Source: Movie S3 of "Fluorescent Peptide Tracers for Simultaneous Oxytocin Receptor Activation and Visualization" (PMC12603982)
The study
The authors make fluorescent peptides based on the hormone oxytocin, varying the linker between peptide and dye, and test them as tools for studying the oxytocin receptor (OTR), a G protein-coupled receptor, in cells.

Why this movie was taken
To test one tracer, compound 10, in live single-particle tracking. It carries the far-red dye Cy5s and was added at 1 nM just before acquisition. Left panel: parent HEK293 cells. Right panel: HEK293 cells stably expressing human OTR fused to GFP (hOTR-GFP). Both are raw, low-resolution TIRF (total internal reflection) images, which favour signal close to the glass. The grey signal is tracer fluorescence in far red; cell outlines are not marked. 1000 frames per condition were acquired at 50 Hz (20 ms each), about 20 s, played at 50 frames per second, so roughly real time. The file holds fewer distinct frames than that. Scale bars 5 µm.

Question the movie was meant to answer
What tracer signal is detected in each cell line, and how does any signal behave over time?

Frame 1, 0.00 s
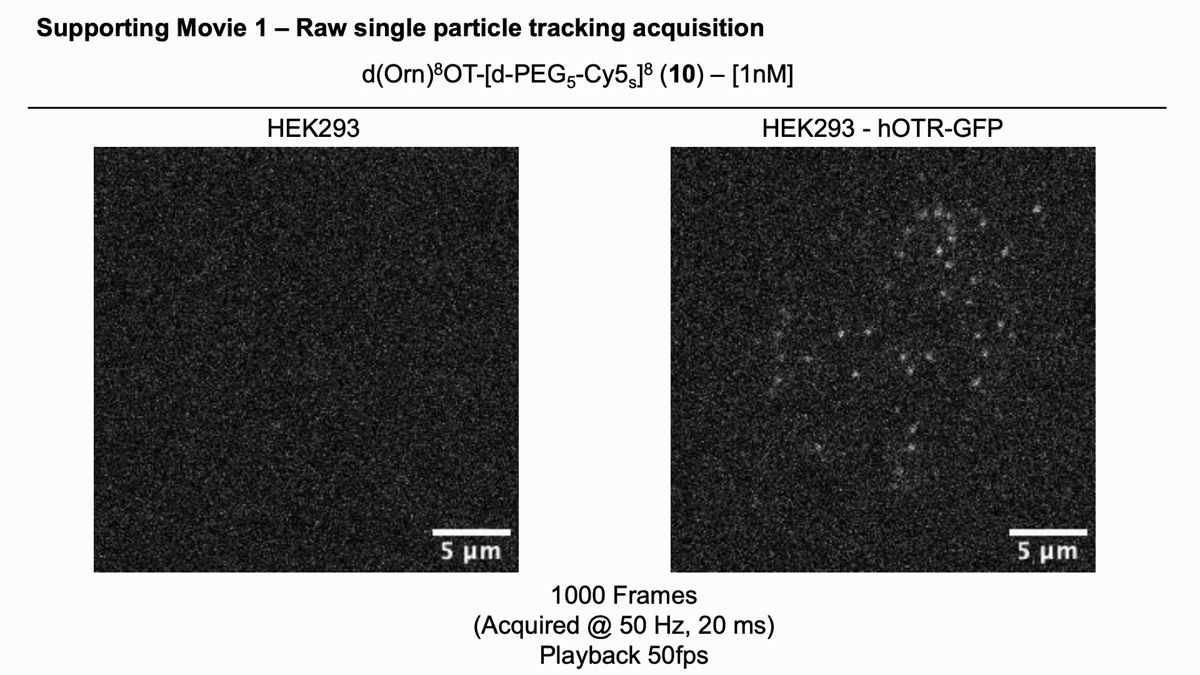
The oxytocin receptor sits in the plasma membrane, where binding of the nine-residue peptide hormone oxytocin activates it, mainly through Gq and calcium release. In other work, agonist-bound receptors also recruit arrestin and are often gathered into clathrin-coated pits for internalisation. Tracer 10 is an oxytocin analogue carrying Cy5s through a PEG linker on the side chain at position 8, so its far-red signal reports the peptide, not the receptor itself. Free peptide in solution diffuses too fast to form a sharp spot in 20 ms; peptide held at the membrane against the glass moves slowly enough to do so. The experiment asks whether that holding requires the receptor, and how the bound complexes then move and persist.

Tracer is already bound to the hOTR-GFP cells in this first frame: roughly 30 diffraction-limited puncta are scattered over part of the field, some crowded into an arc, while the parent HEK293 field shows only noise. That contrast points to receptor-dependent binding with little sticking to membrane or glass. At 1 nM, probably only some receptors are occupied. Each punctum could be one ligand–receptor complex or a small cluster, and the arc may follow a membrane edge or fold; one frame cannot decide.

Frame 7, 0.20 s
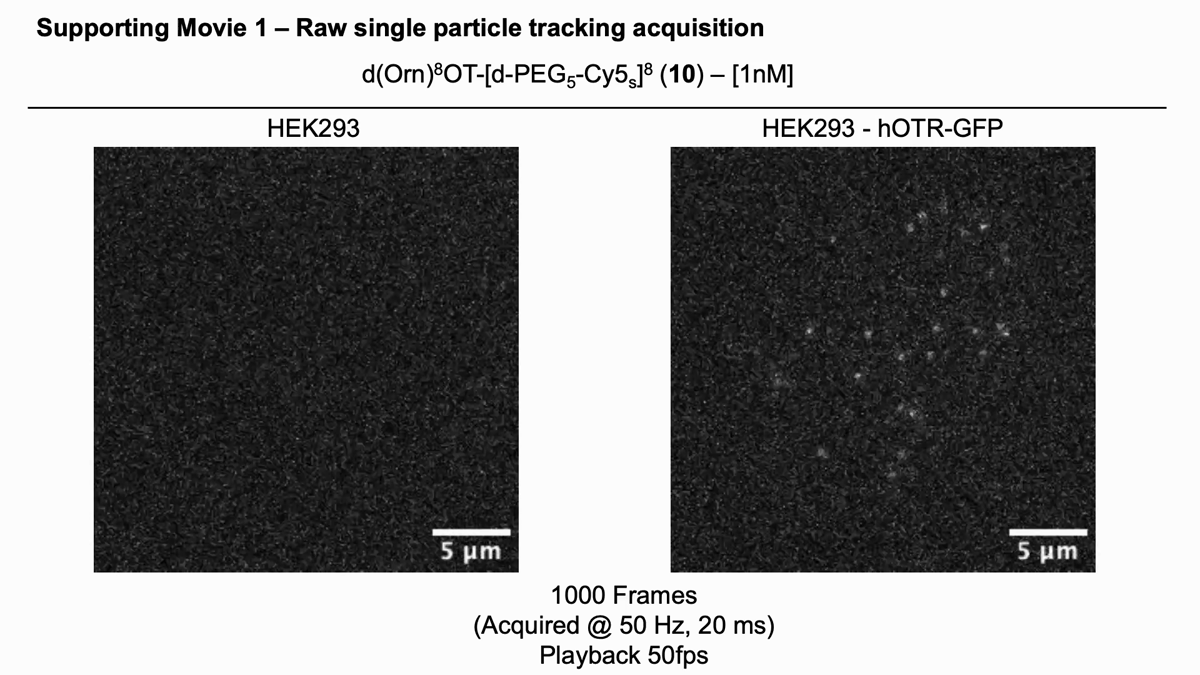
The tracer-bound receptors in the hOTR-GFP cells are already losing visible signal fast: about a third of the puncta present at the start are gone by 0.20 s, falling from the low or middle thirties to about 22–25. Prebound tracer that is bleached or driven into dark states as illumination begins would produce such a drop within tenths of a second; dissociation is less likely, because high-affinity peptides usually stay bound longer, and movement out of the TIRF field probably adds a little.

The surviving complexes span a range of mobility. Several central puncta stay within about 0.2 µm of their starting points throughout, as expected for receptors diffusing slowly or briefly confined by the cortical actin mesh or clathrin structures; others shift by 0.5–0.8 µm. The arc loses its shape by 0.07 s as its members move apart or darken, though four or five can be followed to 0.20 s. It was therefore no rigid array of receptors; mobile complexes along a membrane border would disperse in the same way, so an edge there stays possible.

The parent cells still show no persistent puncta, supporting receptor-dependent binding.

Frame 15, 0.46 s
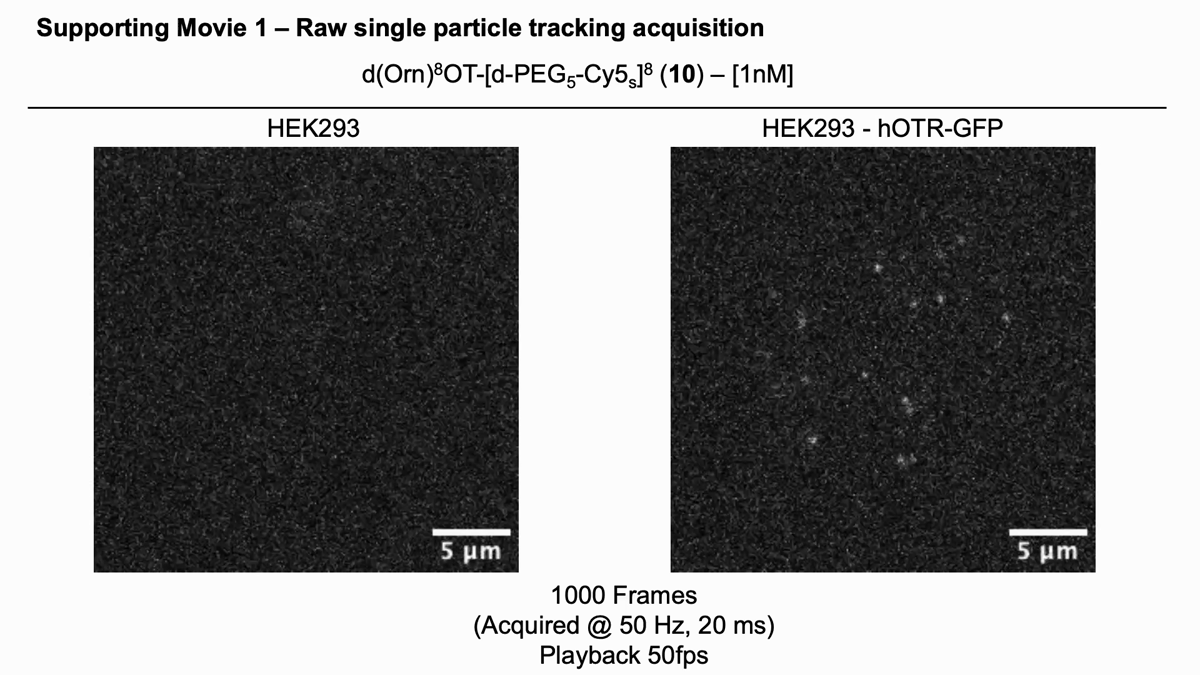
The oxytocin receptor complexes continue to lose their tracer signal one by one while a subset stays nearly in place. At least three puncta in the hOTR-GFP cells, plus a neighbouring pair, can be followed through most of the interval, straying about half a micrometre or less. Pooled over the complexes that can be followed in this first half second, the steps fit lateral diffusion near 0.2 µm²/s, close to the fast state reported for another GPCR, the muscarinic M1 receptor (about 0.14 µm²/s, with slower and confined states at 0.04 and 0.01; PMC11090110). The pair stays well over half a micrometre apart, too far for a receptor dimer, so these are probably separate complexes.

Visible puncta fall further, from about 25 to 15. A few new ones appear and then stay for several frames, so some tracer is arriving or recovering meanwhile. The net loss fits bleaching or dark-state entry of a prebound pool; internalisation usually takes tens of seconds or more, so it is an unlikely cause.

Parent cells still hold no sharp puncta. A faint diffuse haze there at 0.46 s could be unbound or out-of-focus tracer, but one frame cannot establish this.

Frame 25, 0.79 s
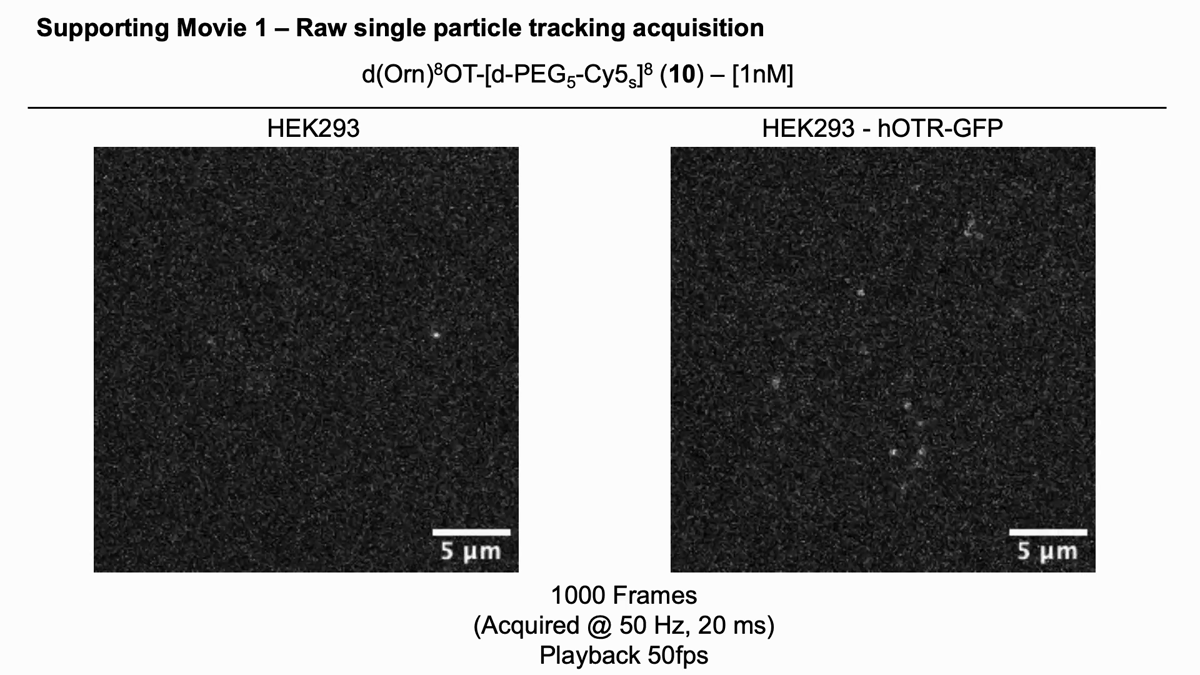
The early loss of tracer signal from the receptor-expressing cells is levelling off. Puncta on the hOTR-GFP cells number about 12–13 by 0.63 to 0.79 s, after a smooth fall with a time constant of roughly 0.4 s. That shape suggests a pool of complexes bound before illumination and lost at one typical rate, probably by bleaching or dark states, leaving a smaller population kept up by new binding, dye recovery or lateral arrival.

Tracer now appears in the parent cells too, so holding at the surface does not strictly require hOTR-GFP. One faint spot is visible there from about 0.6 to 0.79 s without moving, and a sharper one appears at 0.79 s. Tracer stuck to glass or membrane is the likeliest cause; rare endogenous receptor is possible. The hOTR-GFP cells still hold far more tracer, so receptor-dependent binding remains the main interpretation.

One central particle stays within about half a micrometre throughout, consistent with slow or confined receptor diffusion. A small group of puncta near the top of the field keeps its place while its shape changes, perhaps several complexes sharing a membrane patch.

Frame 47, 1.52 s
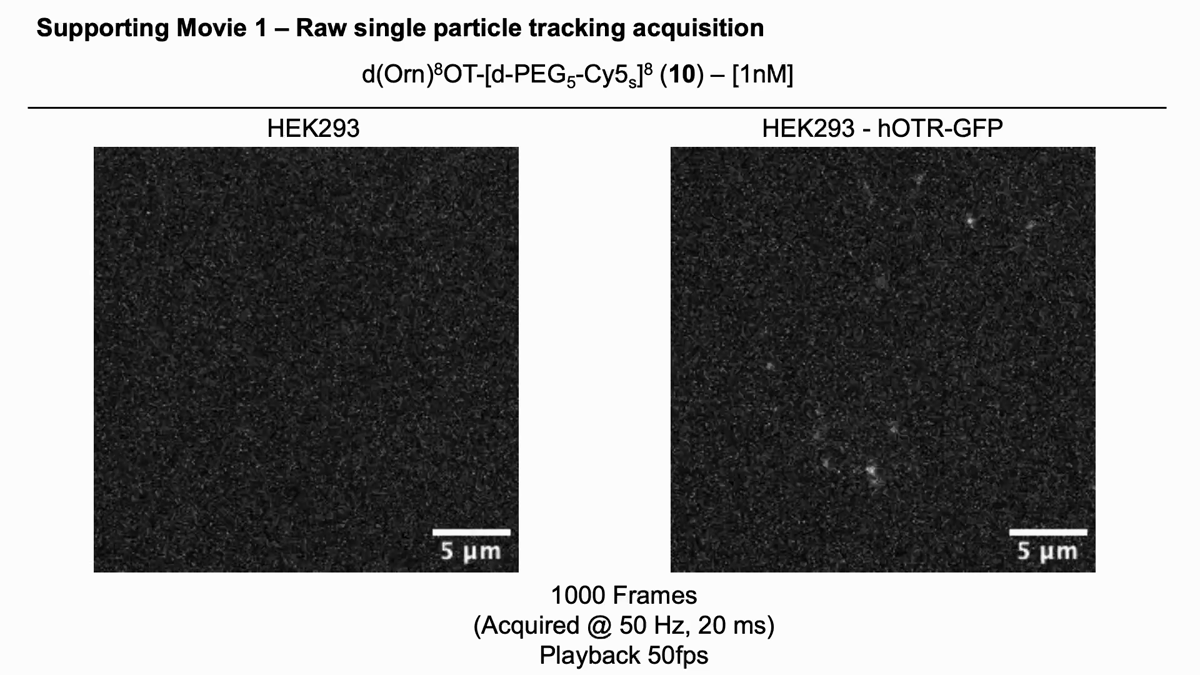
The tracer-bound receptors turn over individually while the population stays roughly constant, at about 10 to 15 puncta in the hOTR-GFP cells. A central particle remains within about 0.4 µm from 0.79 to 1.39 s and is gone by 1.52 s, as expected for a slow or confined complex ending in dye bleaching, blinking or escape. Another, farther toward the side, probably wanders about 1.5 µm between 0.92 and 1.39 s, suggesting some receptors diffuse more freely, though its identity between frames is not certain.

In the lower group, a punctum held in place since 0.92 s becomes elongated by 1.29 s and brighter by 1.52 s. Probably a second complex has moved or bound close by; clustering is possible, but optical overlap cannot show receptor contact.

The parent cells' faint spot stays fixed until 1.16 s, then disappears, and other spots there are brief. This favours occasional stuck tracer; no parent punctum is evident from 1.29 to 1.52 s, so sustained receptor-independent binding looks rare.

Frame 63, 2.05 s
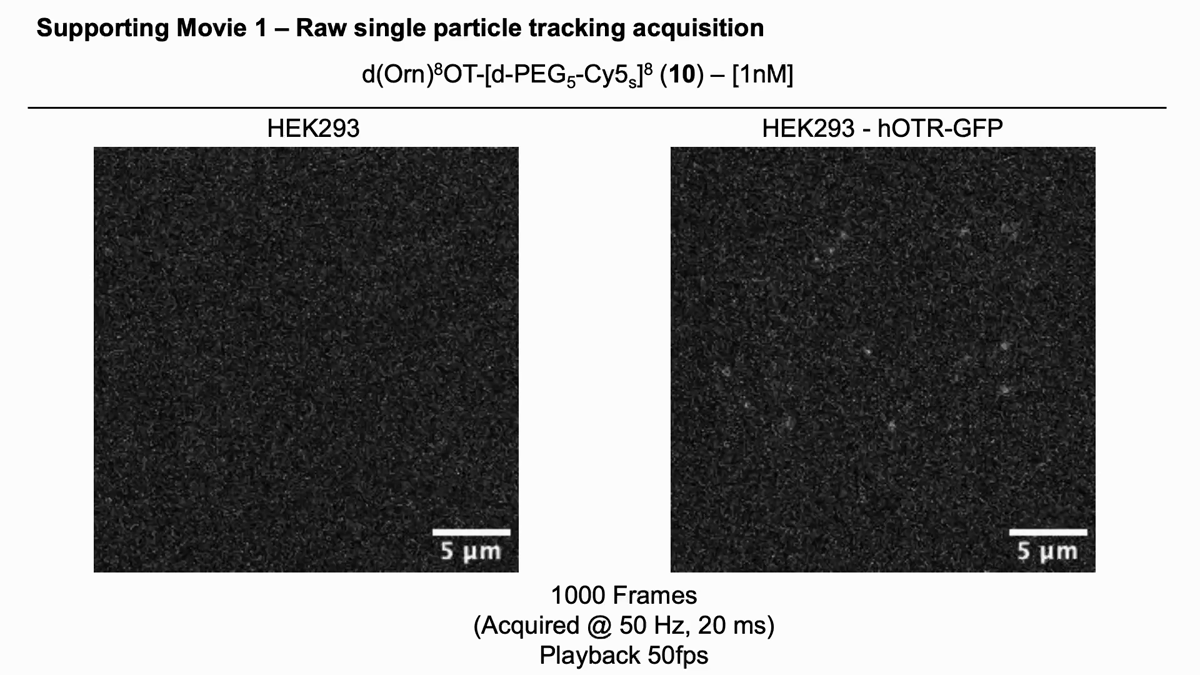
The tracer-bound receptors show both kinds of motion side by side. In the hOTR-GFP cells, one lower central complex stays within about half a micrometre from 1.52 to 2.05 s, dimming to about half around 1.78 s and then recovering at the same site. Dye blinking on a slow or confined receptor explains this most simply, although rebinding there or tracer stuck to the glass could look alike. Another, probably a single particle toward the side, moves about 1 µm between 1.6 and 2.05 s, at least as fast as the average complex earlier, but one track cannot give a reliable coefficient.

The lower bright pair shifts and dims by about 1.78 s and is gone by 1.88 s, which favours transient overlap over lasting clustering. Visible puncta dip to about 5–7 at 1.88 s and return to ten or more by 2.05 s, so new or recovered signal still offsets losses.

The parent cells gain one faint spot at about 1.72 s, which recurs at the same site, without visible drift, until close to the end of the interval. Such immobility resembles stuck tracer. One spot against about ten still supports receptor-dependent binding.

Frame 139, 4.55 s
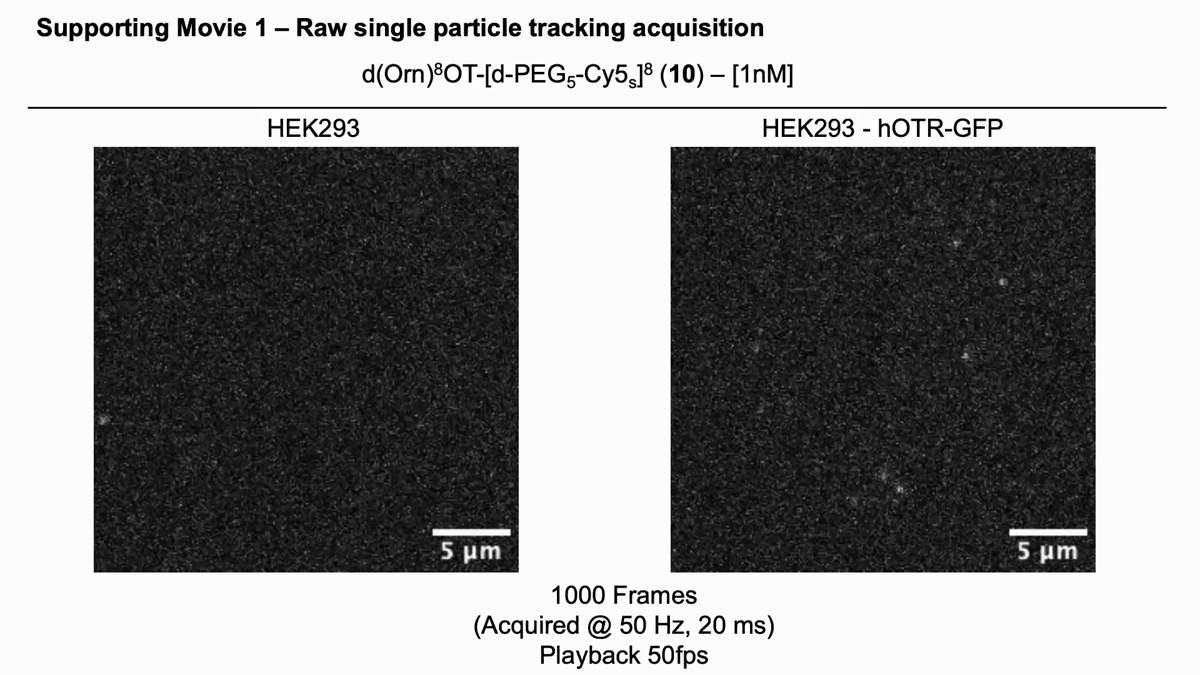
The oxytocin receptors keep exchanging visible tracer signal over seconds, with no further net loss. In the hOTR-GFP cells puncta fall from about ten to five or six at 3.30 s, recover to about ten by 4.13 s, and number about seven at 4.55 s. Swings of this size are what chance gives when some nine or ten complexes appear and vanish independently, so they need no common trigger; steady replacement by new binding, dye recovery or lateral arrival does have to continue.

Since the first second the accumulated puncta trace a ring about 18 by 21 µm, probably the border of one spread cell, with few in its middle, where puncta had been as dense as elsewhere at the start. Tracer reaching the narrow cleft under the cell from its edge, or unbleached complexes diffusing in from the upper membrane, could produce this.

Some complexes linger: a bright one holds its site within 0.1 µm from 2.51 to 3.04 s, while a lower one drifts about 1 µm from 3.96 to 4.55 s.

The parent cells keep one fixed spot to about 2.5 s, then show isolated flashes at different sites, including 2.84 and 3.30 s, and another fixed spot from about 4.3 s, consistent with nonspecific adhesion.

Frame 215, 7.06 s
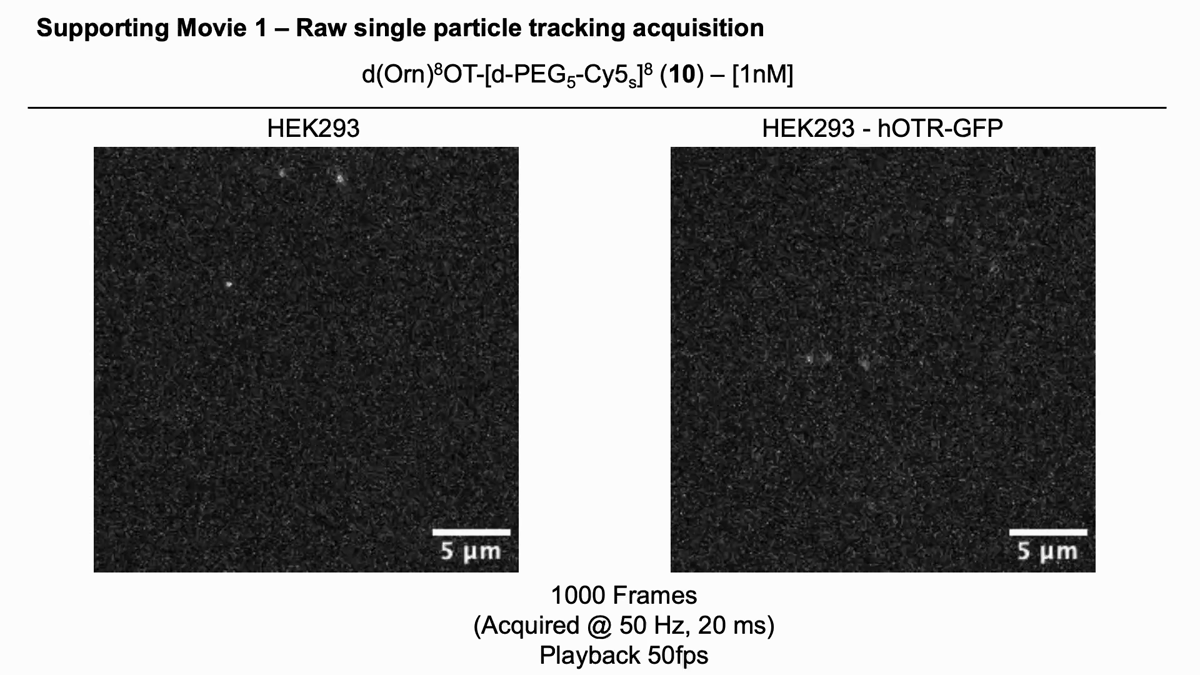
The parent cells now hold tracer for a second or more at fixed sites. One spot there stays in place from before 4.55 s to about 6 s; another is present from 5.81 to 7.06 s and a third from about 6.0 to 7.06 s, each wandering by no more than about 0.05 µm, which is the limit of measurement here. Such immobility fits tracer stuck to glass or debris better than tracer on a freely moving membrane protein. In other work, a labelled parathyroid hormone peptide also bound cell-free coated glass and stayed immobile there (PMC11615292).

The hOTR-GFP field mostly behaves differently. Its visible population rises from about five at 5.38 s to about ten or more at 6.63 s, then falls to about five by 7.06 s, within the range expected by chance, and most sites change between frames. A central pair shifts by about 0.4–0.8 µm after 6.6 s, consistent with receptor diffusion. One lower spot stays fixed within 0.1 µm from 5.35 to 6.93 s; it lies at or just beyond the border traced by the mobile complexes, so it is probably stuck tracer too. At 7.06 s the parent cells show three spots against five or six, making mobility, as well as number, important for recognising receptor-bound tracer.

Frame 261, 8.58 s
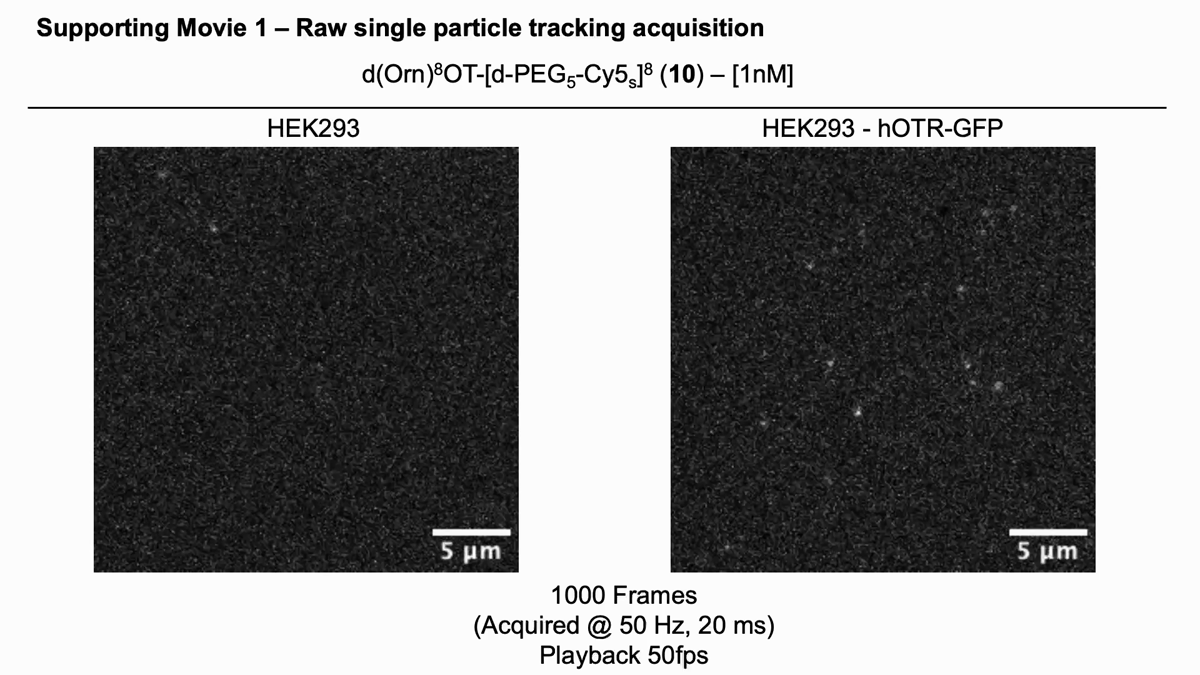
The receptor-expressing cells regain visible tracer while the parent cells lose theirs. Puncta on the hOTR-GFP cells rise from about five to ten by 7.33 s, then fluctuate, ending near a dozen at 8.58 s against two in the parent cells.

A central trio there persists to 7.33 s; one member stays within about half a micrometre until 8.12 s, fitting slow or confined diffusion, while another travels about 1.5 µm by 7.8 s, as a mobile receptor should. After 8.12 s the slow one is gone, and a particle seen about 1 µm away at 8.25–8.32 s may be a new arrival rather than the same complex released. One upper punctum stays fixed from 7.72 to 8.58 s inside the area where complexes move: an immobilised receptor or stuck tracer. Puncta also appear along a thin line projecting from the cell's outline, shifting along it by 8.51 s, so receptors probably occupy slender processes as well.

In the parent cells, one fixed spot dims by about half at 7.33 s, recovers in place, then vanishes in a single step after 7.66 s, as one or a few dyes would. All three earlier spots disappear separately by 8.1 s, consistent with bleaching or detachment; another, from 8.05 s, barely moves.

